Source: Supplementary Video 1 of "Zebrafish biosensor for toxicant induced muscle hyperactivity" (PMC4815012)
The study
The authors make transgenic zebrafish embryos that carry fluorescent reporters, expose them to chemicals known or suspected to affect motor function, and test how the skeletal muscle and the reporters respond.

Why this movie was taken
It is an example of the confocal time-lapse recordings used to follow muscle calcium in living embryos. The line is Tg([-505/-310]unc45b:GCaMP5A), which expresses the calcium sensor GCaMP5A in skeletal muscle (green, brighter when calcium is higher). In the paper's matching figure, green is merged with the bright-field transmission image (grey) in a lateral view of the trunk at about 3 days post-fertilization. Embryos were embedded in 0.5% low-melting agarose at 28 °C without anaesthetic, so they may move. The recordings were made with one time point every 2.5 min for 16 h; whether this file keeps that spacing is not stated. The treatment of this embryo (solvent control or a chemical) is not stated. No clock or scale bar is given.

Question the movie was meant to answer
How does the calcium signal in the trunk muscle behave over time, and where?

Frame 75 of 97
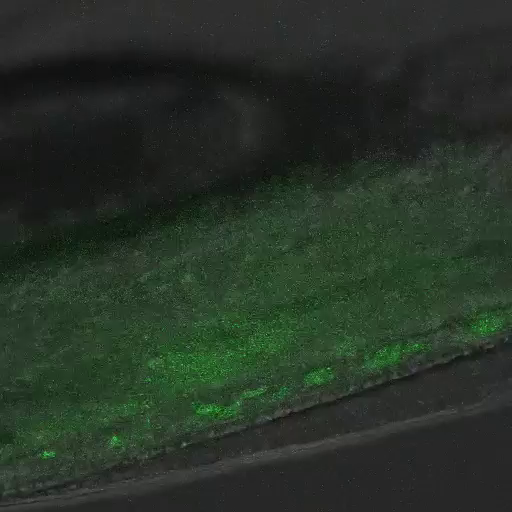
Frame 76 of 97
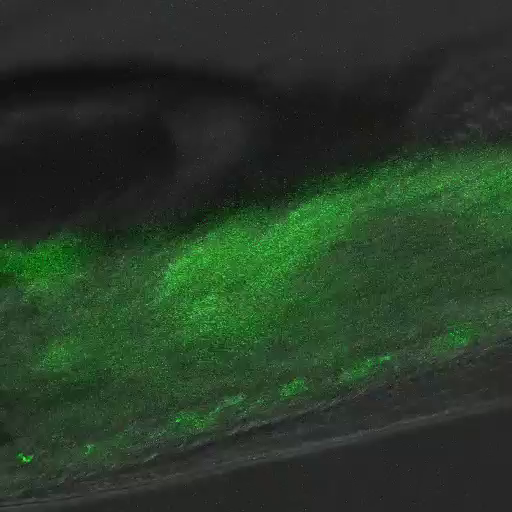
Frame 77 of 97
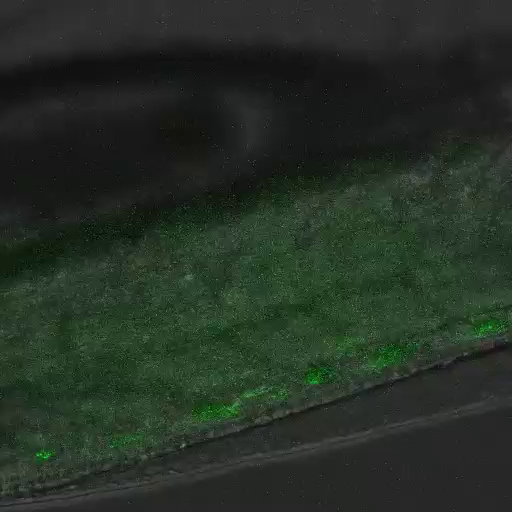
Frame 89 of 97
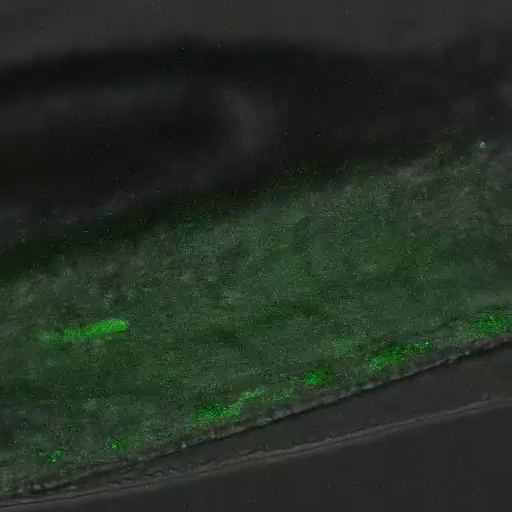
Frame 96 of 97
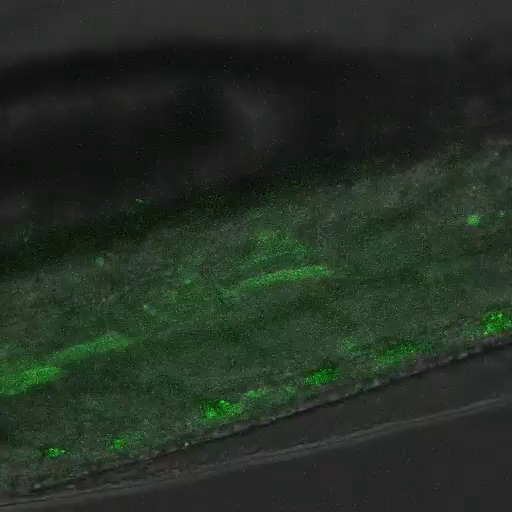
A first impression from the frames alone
Single fibres enter prolonged high-calcium states late in the movie and the state appears in other fibres in turn. Seen: one club-shaped fibre stays several times brighter than its neighbours for about nine frames and then fades by 92. New streaks then appear, some close to the faded fibre and offset across what looks like a septum, and persist to 96. Group activations earlier cleared by the next new image. Known: normal SERCA clearance after a twitch takes seconds or less. Inference: these fibres have repeated private firing, leaky membranes or failing clearance, and the state may spread to neighbours or recur in a vulnerable region. A fade could be recovery or sensor loss from a dying fibre.

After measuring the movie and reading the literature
A single muscle fibre that stayed calcium-bright
In one live zebrafish embryo, one trunk muscle fibre kept a high calcium-sensor signal over nine successive images while its surroundings stayed dim, then went dark within one image step; later bright fibres appeared elsewhere, but no more often beside it than chance would give.

What cannot be tested comes first. The movie has no calcium-insensitive reference, no depth series, no fast imaging, no stated chemical and no clock, and the paper's two other films have no calcium channel. The cause of what follows is therefore inference.

Seen: trunk muscle in this embryo lights in groups and is dark by the next image; activations at 11, 68 and 76 raise trunk green to 41, 61 and 46 and are gone one image later. One headward fibre behaves differently. A short segment lights at 81, the whole fibre is bright at 82, and it stays at 64-79 against a surround of 26-28 through 89, 62 at 90, near surround at 92 and equal to it at 93. Its outline holds at 94-102 px. Of 41 bright-patch tracks, this 1 lasts nine images; the next longest last four.

The first reading needs narrowing. Every sixth frame is a copy, so there are 80 images, and the streaks of 94-96 were seen in only three. Shorter solitary events occur from frame 10 onwards. A prolonged state is shown for one fibre, not for others in turn. Spread fails its test: 1 of 13 patches starting in 92-96 is centred within 20 px of the fibre (one more is borderline), and about 8% of the trunk lies that close, so about one is expected by chance. The nearby streak at 94 is about a fibre's width dorsal, after two dark images.

Refocusing is the main rival. The fibre vanishes as transmission similarity between images drops from 0.80 to 0.67, which counts against my reading. Yet 82 and 84, with the fibre bright, resemble 90 no better (0.65) than 92 does, and dorsal spots and sharpness hardly change. The best explanation, about 70%, is a private high-calcium state: a plateau, or firing caught nine times in nine. Whether it ended by recovery or by loss of sensor is unknown; lack of shortening argues against a retracting fibre of the kind seen in dystrophic zebrafish.

The source paper analyses trunk-wide spike height and interval. Its Fig 5G holds one galanthamine trace that rises and stays up, and Fig 5F a late propoxur plateau, neither discussed in the passages read. Calcium overload under excess cholinergic drive is established and invoked in related zebrafish work. What remains new is one unreplicated event resolved to a single fibre: a new case of a known kind.

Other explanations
1. Refocusing of a constantly bright fibre (about 16%). For: no red reference; similarity falls as it vanishes. Against: dorsal spots 74, 68, 68 and sharpness 8.3, 8.0, 8.0 at 90, 92, 93; the outline survives the 15 px shift at 84, where similarity to 90 is equally low and the dorsal spots are dimmer (55.7).
2. Ordinary twitches, each caught by chance (about 10%). For: spikes are common in Fig 5. Against: nine of nine images, in this one fibre.
3. Video compression ghost (about 3%). Against: it follows movement; large events clear at once. Green is blocky, so fine 'stripes' should not be trusted.
4. Bright cell or debris (about 1%). Against: full-length rod along the fibre direction.
How it ended, recovery or sensor loss through a broken membrane, cannot be told: signal returned to the surround, not below it, and length never shortened, but out-of-focus light could mask a loss.

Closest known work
Nearest: PMC4815012 (source, opened): same line and movie, trunk-wide spikes, with unremarked plateaus in Fig 5F-G. What is left as new: one such state resolved to one fibre, 1 event.
PMC3242778 (opened by passages): AChE inhibition in zebrafish; links raised calcium to hspb11 and cites work that continuous calcium elevation causes fibre degeneration; no live single-fibre calcium in the passages.
PMC11395142 (opened by passages): SERCA1-deficient accordion zebrafish/Brody disease, prolonged cytosolic calcium; genetic, not one fibre.
PMC6858319 (opened by passages): live tracking of single dystrophic fibres that detach and hypercontract; no calcium imaging in the passages, and the fibre here did not shorten.
PMC8021586 (opened by passages): altered calcium transients in dissected adult desmin-mutant fibres; evoked, not in vivo.
Ten searches found no minutes-long single-fibre plateau in intact zebrafish trunk; papers outside this open collection were not searched.

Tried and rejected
Codec ghost: the patch moves with the trunk. Saturation: none. Same fibre relighting at 94: unlikely, offset and tilt differ. Hypercontraction: length constant. Late-only onset: shorter events from frame 10. Spread to neighbours: 1 of 13 within 20 px, about 1 expected. Focus change: tested in transmission around the fibre, weakened but not excluded. Matching to a Fig 5 trace: not attempted, no clock or treatment. Tracker caveats: the 4-image tracks are a small spot at 17-21 and a patch from 93 that may join different fibres; large diffuse activations at 68 and 76 are mostly outside its size scale, and tracks are patches, not identified fibres.

